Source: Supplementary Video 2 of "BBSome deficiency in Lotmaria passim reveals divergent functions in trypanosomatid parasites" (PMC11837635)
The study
Lotmaria passim is a single-celled, flagellated trypanosomatid that infects the honey bee hindgut. The authors study the BBSome, an eight-protein complex known for its part in transport in cilia and flagella. They disrupt the gene for one subunit, LpBBS2, with CRISPR, replacing part of its coding sequence with a hygromycin resistance gene, and compare these parasites with wild type and with mutants given LpBBS2 back on a plasmid.

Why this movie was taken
It is the LpBBS2-deficient sample in a set of three; Video 1 is wild type and Video 3 the rescued parasites. The culture was started at 10,000 cells/mL and filmed after 3 days at 30 °C. It is a single panel of many parasites in culture, with no fluorescent marker described; the colours are not a reporter. Images were taken every second for 1 min (the file has 55 frames). There is no printed clock or scale bar. Individual parasites were tracked by software to measure total distance travelled.

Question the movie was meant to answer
How do parasites lacking LpBBS2 move in culture, and how far do they travel in a minute?

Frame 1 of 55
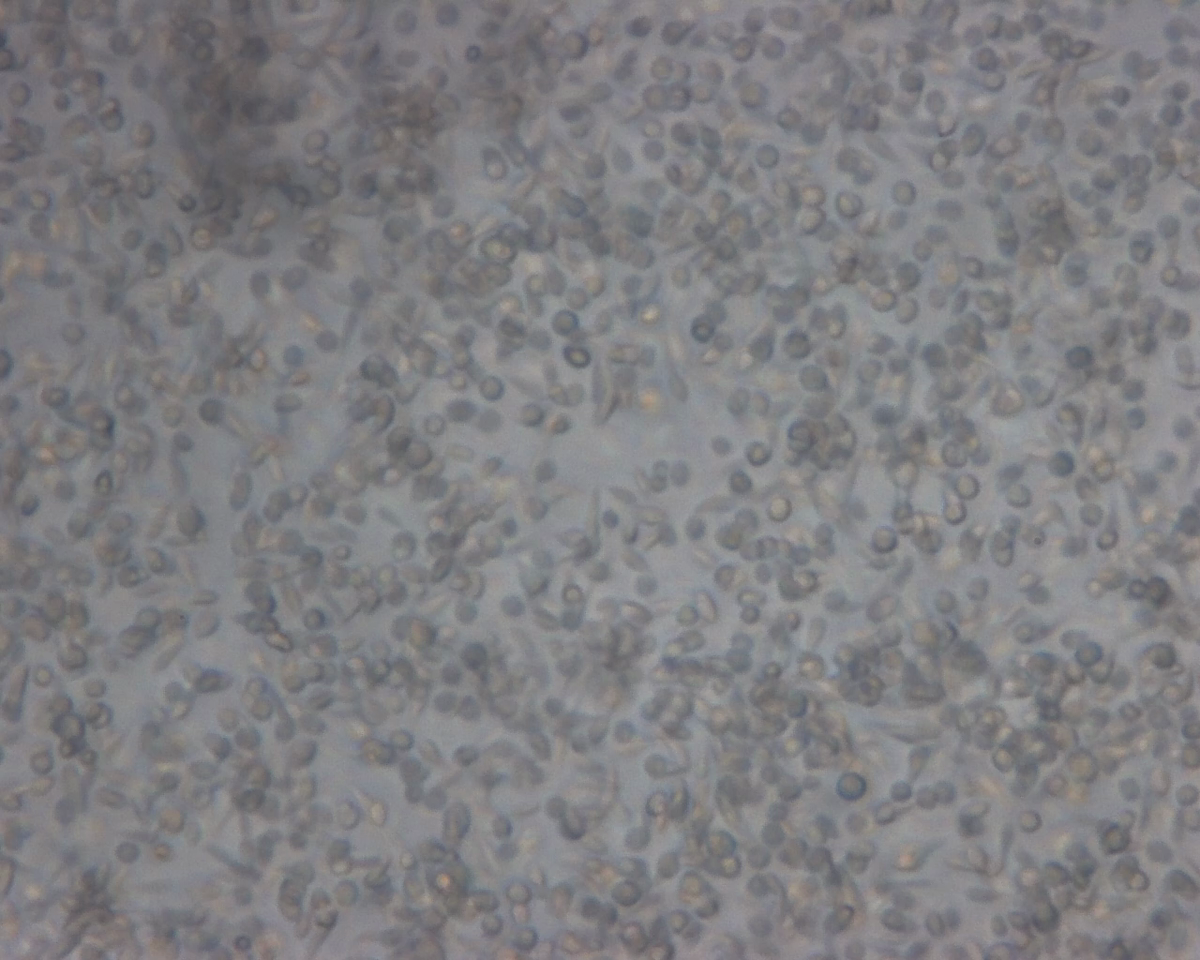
Lotmaria passim swims with a single flagellum at the front of the cell, and in trypanosomatids generally the beating axoneme, braced by a paraflagellar rod, pulls the body forward. The flagellum is built by intraflagellar transport, motor-driven trains running along its microtubules. The BBSome works with those trains as a cargo adaptor, mainly sorting membrane proteins into and out of the flagellum, so losing the LpBBS2 subunit may spare the axoneme yet alter flagellar membrane composition, length or beat control. In Leishmania, parasites lacking the BBS1 subunit still grow, assemble flagella and swim in culture (PMC3916885). The experiment asks whether these mutants can still propel themselves, and how far.

After three days the mutants have multiplied from a sparse inoculum into a crowded population, so LpBBS2 is not essential for growth in culture. About half of the parasites that can be outlined singly look round or nearly so, others are spindle-shaped, and some gather in clumps, a few arranged like rosettes. In the wild-type and rescued movies filmed the same way, most cells are slender and only about one outline in seven is round. End-on viewing would affect all three strains, so most of these round mutants are probably truly rounded or shortened, and the shape goes with loss of LpBBS2. Clumping is less telling, because wild-type parasites gather in splayed groups too. Flagella are barely resolved in this unlabelled, partly defocused view, so their activity must be judged from how the cells move next.

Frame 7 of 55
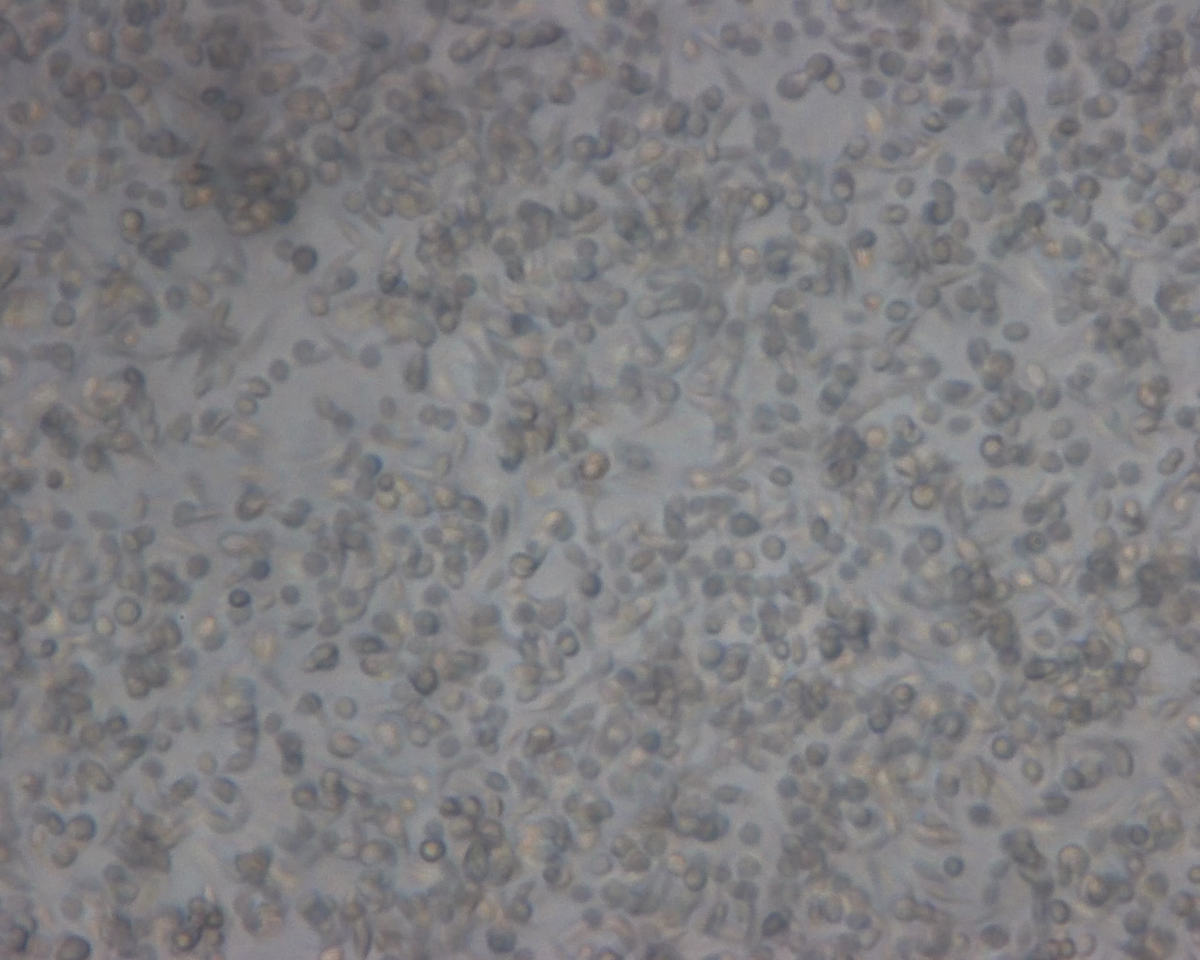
The LpBBS2-deficient parasites are swimming, so losing this BBSome subunit has not stopped the flagellar motor. In about six seconds the population reshuffles almost completely: most single cells cannot be matched from one second to the next, and gaps between parasites open and fill in different places. Brownian motion would barely shift cells this large in a second. A common drift also fits poorly, because clumps and some round cells stay near their original positions while their neighbours are replaced. Dynein-driven flagellar beating is the likely source, though the flagella themselves remain unresolved.

The population does not move evenly. Slender mutants leave their places within a second, whereas roughly one isolated round cell in six stays within half a cell width, beyond what chance resemblance would give. Wild-type and rescued fields keep almost nothing in place over the same second, so the mutants include a slow, mostly rounded fraction. Those cells may beat weakly, have a short flagellum or simply be jostled by swimmers. The persistent clumps suggest that attached cells, probably pulling in different directions, make little net progress. One image per second is too sparse to measure the speed of the faster cells by eye.

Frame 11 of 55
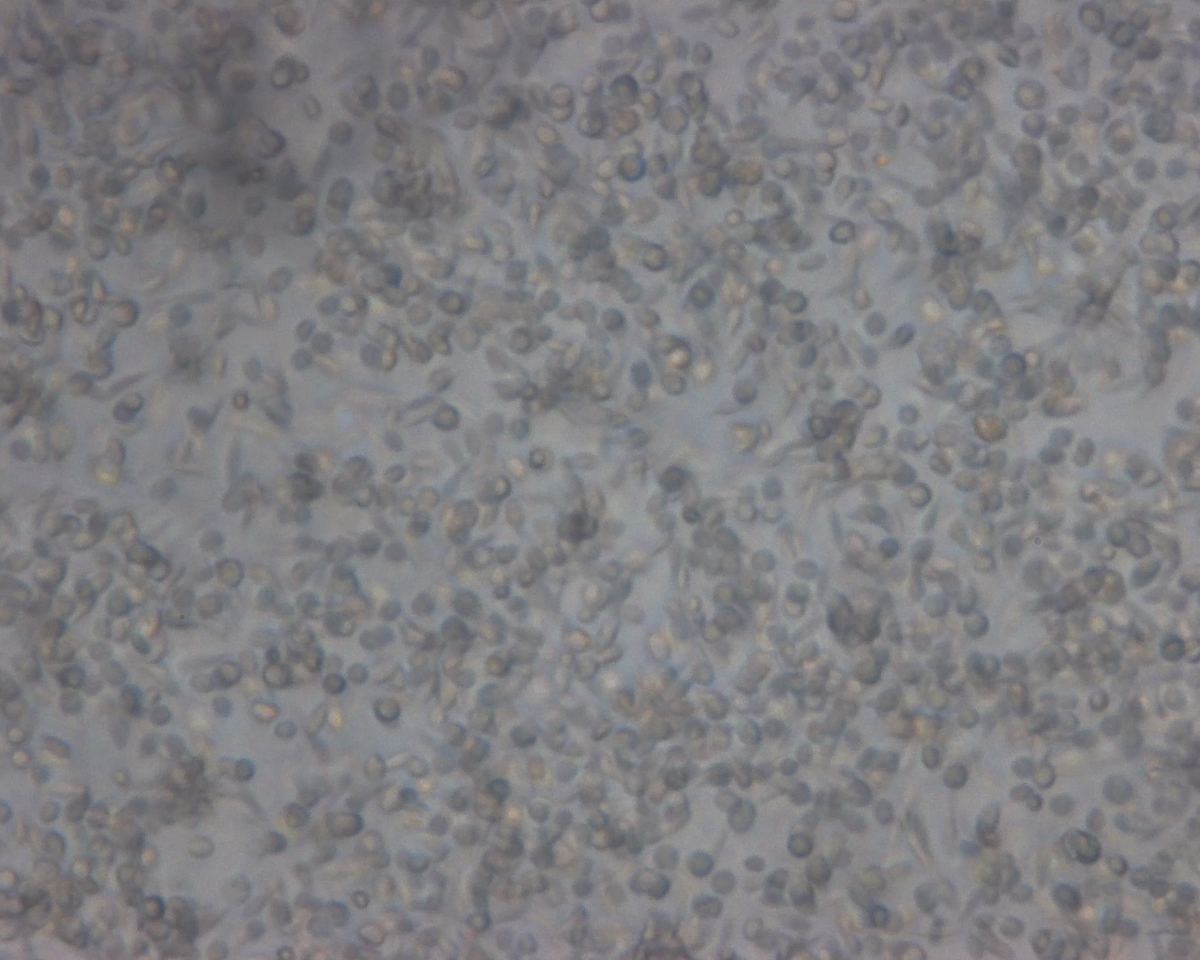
The mutants keep swimming, with no sign of slowing over these four seconds. Most single cells, and nearly all the slender ones, are redistributed at every one-second step, while a minority of round cells hold their places for a second or more. The propulsion is therefore sustained rather than a brief burst, but not shared equally, and the frames cannot show whether individual parasites swim straight or tumble.

Attached parasites behave differently. The clump right of centre stays within a few cell widths while its outline is remodelled, and a smaller dark clump beside it shifts only about a cell width per second in the last two steps. Cells at their edges are probably still beating, joining or leaving, but opposed pulls and extra drag cancel most of the travel. Another group has slender bodies splayed around a dense centre. Wild-type L. passim forms rosettes in late stationary culture with the flagella directed to the centre (PMC10939215), and splayed groups are also present in this study's wild-type movie, so such attachment does not itself require the mutation. Clumping could still lower the average distance even with a normal axoneme.

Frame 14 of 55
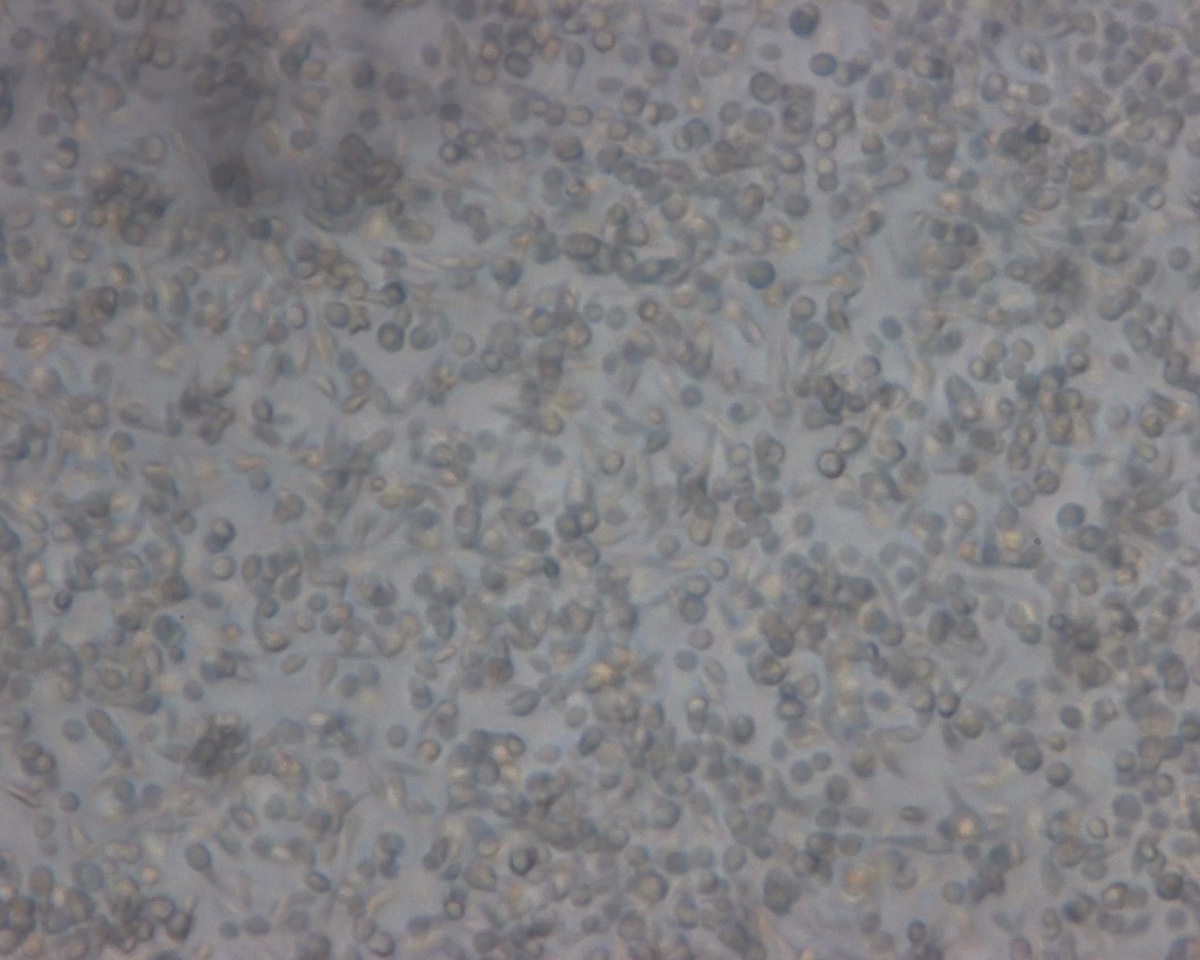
Most free-swimming mutants keep mixing at each one-second step, so flagellar propulsion continues, although some round cells barely shift. The clumps now give a stronger argument against bulk flow. Two of them, on the same side of the field, each creep only about one to three cell widths over three seconds, and in roughly opposite directions, while the single cells around them are replaced. Local forces, probably the unequal pull of attached parasites and buffeting by passing swimmers, explain this better than a shared current.

Attachment itself looks variable. One of these creeping clumps shows slender bodies splayed around it, then a more compact dark core a second later. The larger clump noted earlier persists while its outline changes, but the compact clump near it loses its dark centre and becomes a looser group. Its cells may be separating, though tilting or leaving the focal plane would look similar. If cells are detaching, adhesion is reversible and individuals could alternate between travelling freely and being held back.

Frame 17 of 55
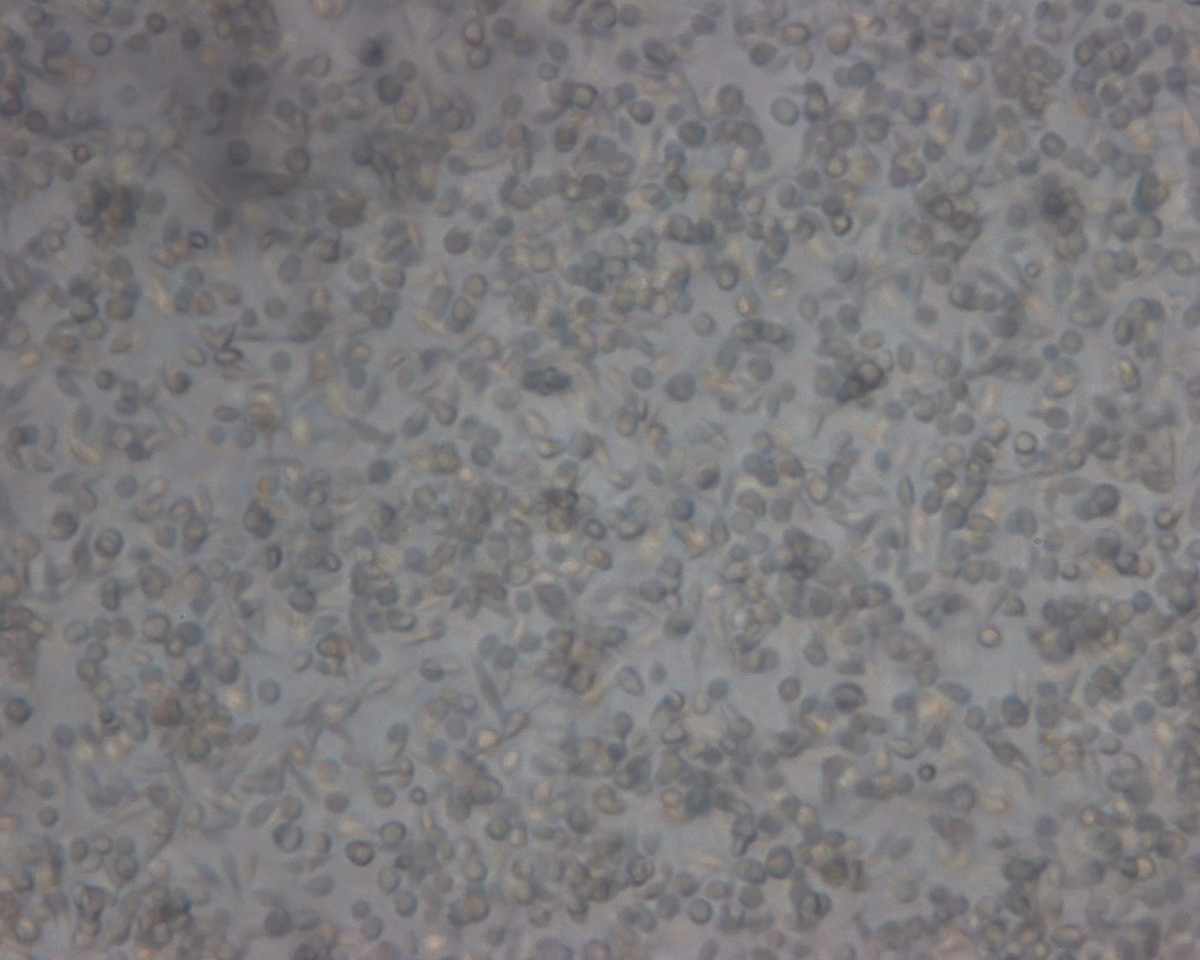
The free-swimming mutants are still propelling themselves: at each one-second step the slender cells and most round ones are redistributed, with no lull that would suggest failing flagella. The clumps persist. One on the right side of the field, loose and drawn out with slender bodies around it, becomes a compact dark cluster over the next two seconds while moving only about a cell width or two. The larger clump below it stays nearby but keeps changing outline, and one on the opposite side holds its place within about a cell width.

This tightening weakens my earlier suggestion that a loosened clump meant cells were detaching. The parasites may instead stay attached while beating flagella splay, rotate or pull the group together, although cells joining, or the clump tilting through the focal plane, could look the same. Either way, attachment outlasts these shape changes and restricts travel without stopping movement, so short tracks from clumped mutants need not mean a weak flagellar motor.

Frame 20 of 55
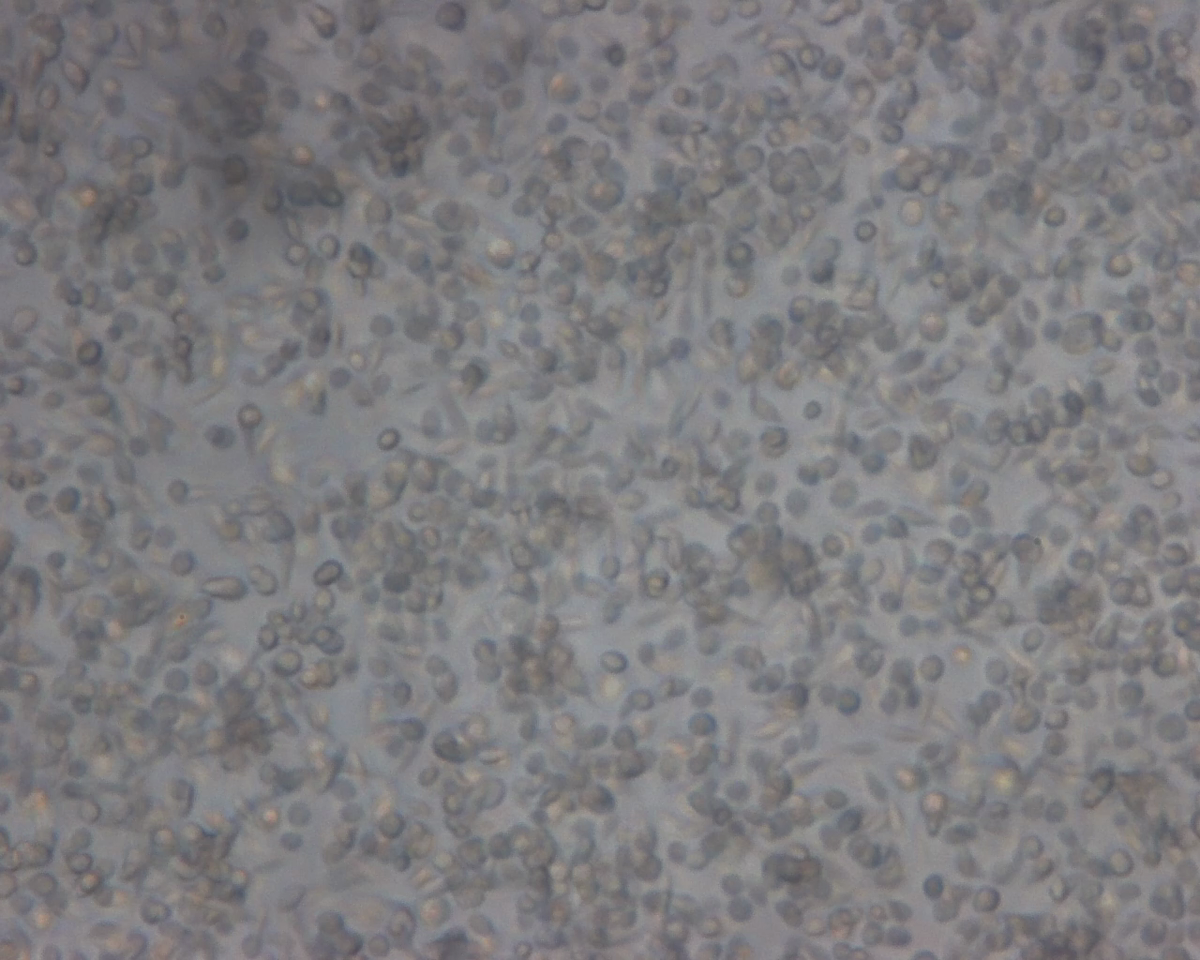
The mutants' attachments allow the cells to rearrange without obviously breaking the group apart. The compact cluster right of centre opens over these three seconds: rounded cells become distinguishable within its dark core, the core blurs, and a looser group remains. It moves only about a cell width per second, while the larger clump below it stays almost in place.

Having tightened just before, this cluster now appears to go both ways, which fits parasites held together by flexible contacts and shifted by their own flagella or by passing swimmers. Rotation or movement through the focal plane could add to the effect, and a few cells may have left, but no individual can be followed out.

Around the clumps, most single mutants are still replaced at every one-second step, so motility persists, while some round cells barely shift. Fast cells could be swapped for one another between images this far apart, so automated tracks may misstate their distance and follow the slow, round ones more faithfully, a bias to bear in mind when mutants are compared with the fast, slender wild type.

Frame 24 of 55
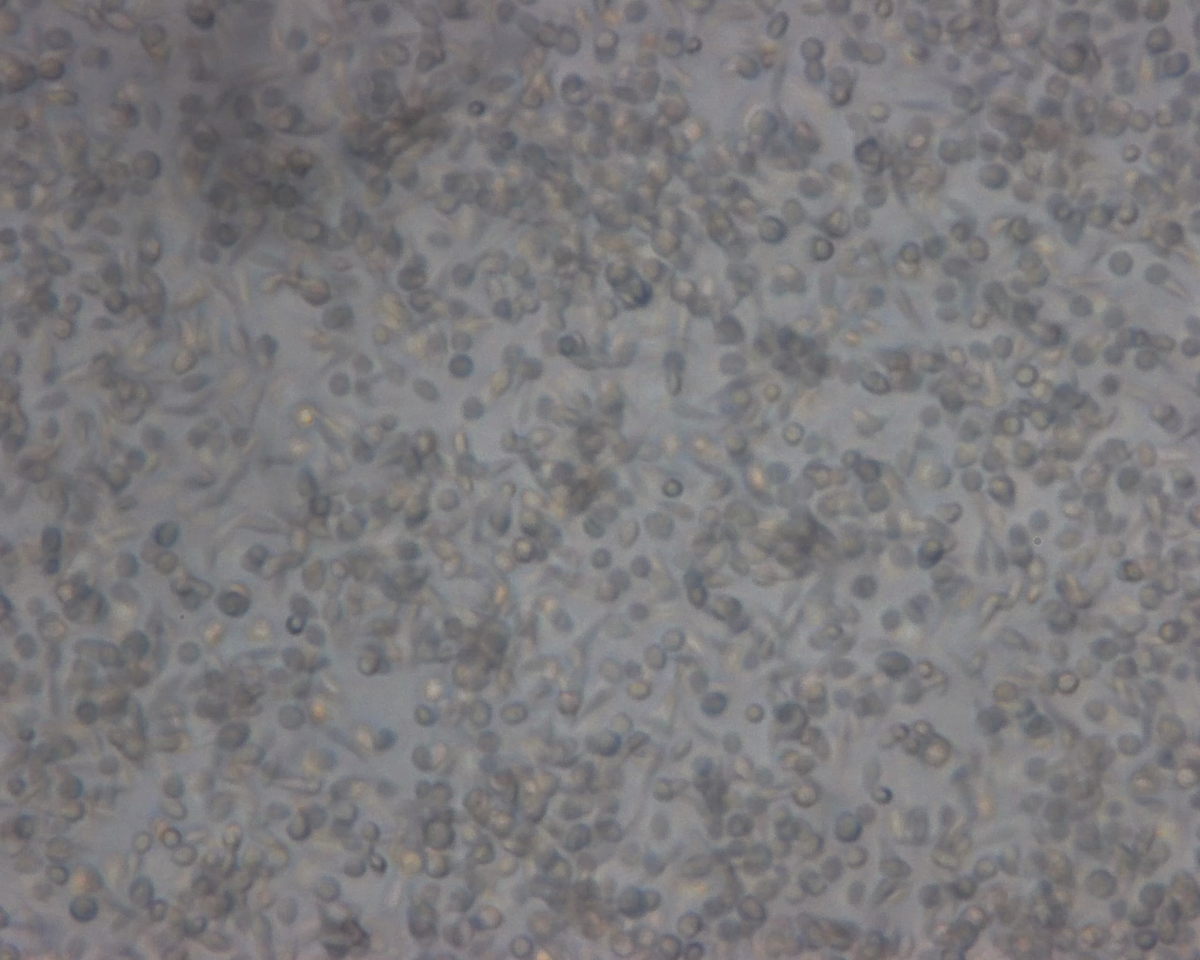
The free-swimming mutants are still driving themselves through the crowd, and at each one-second step most single cells are rearranged. At this size water is effectively so viscous that a cell cannot coast, so continued displacement needs flagella that keep beating, although swimmers probably also stir passive neighbours. The round cells that move less than half a cell width in a second are the best candidates for such passive or weakly beating cells.

The clumps hold together. The cluster that had just loosened regains a dark core within a second, blurs again over the next two and is dense once more at the end, while shifting only a cell width or two over four seconds. That favours reversible rearrangement over break-up, though rotation through focus could contribute. The larger clump beside it shifts about one cell width in a different direction, so independent local forces still fit better than a shared current.

Near the centre, a loose grouping gains a dark core and then shows slender bodies splayed from one side. Parasites may be gathering there, perhaps by flagellar adhesion, but an existing rosette turning or rising into focus is equally possible.

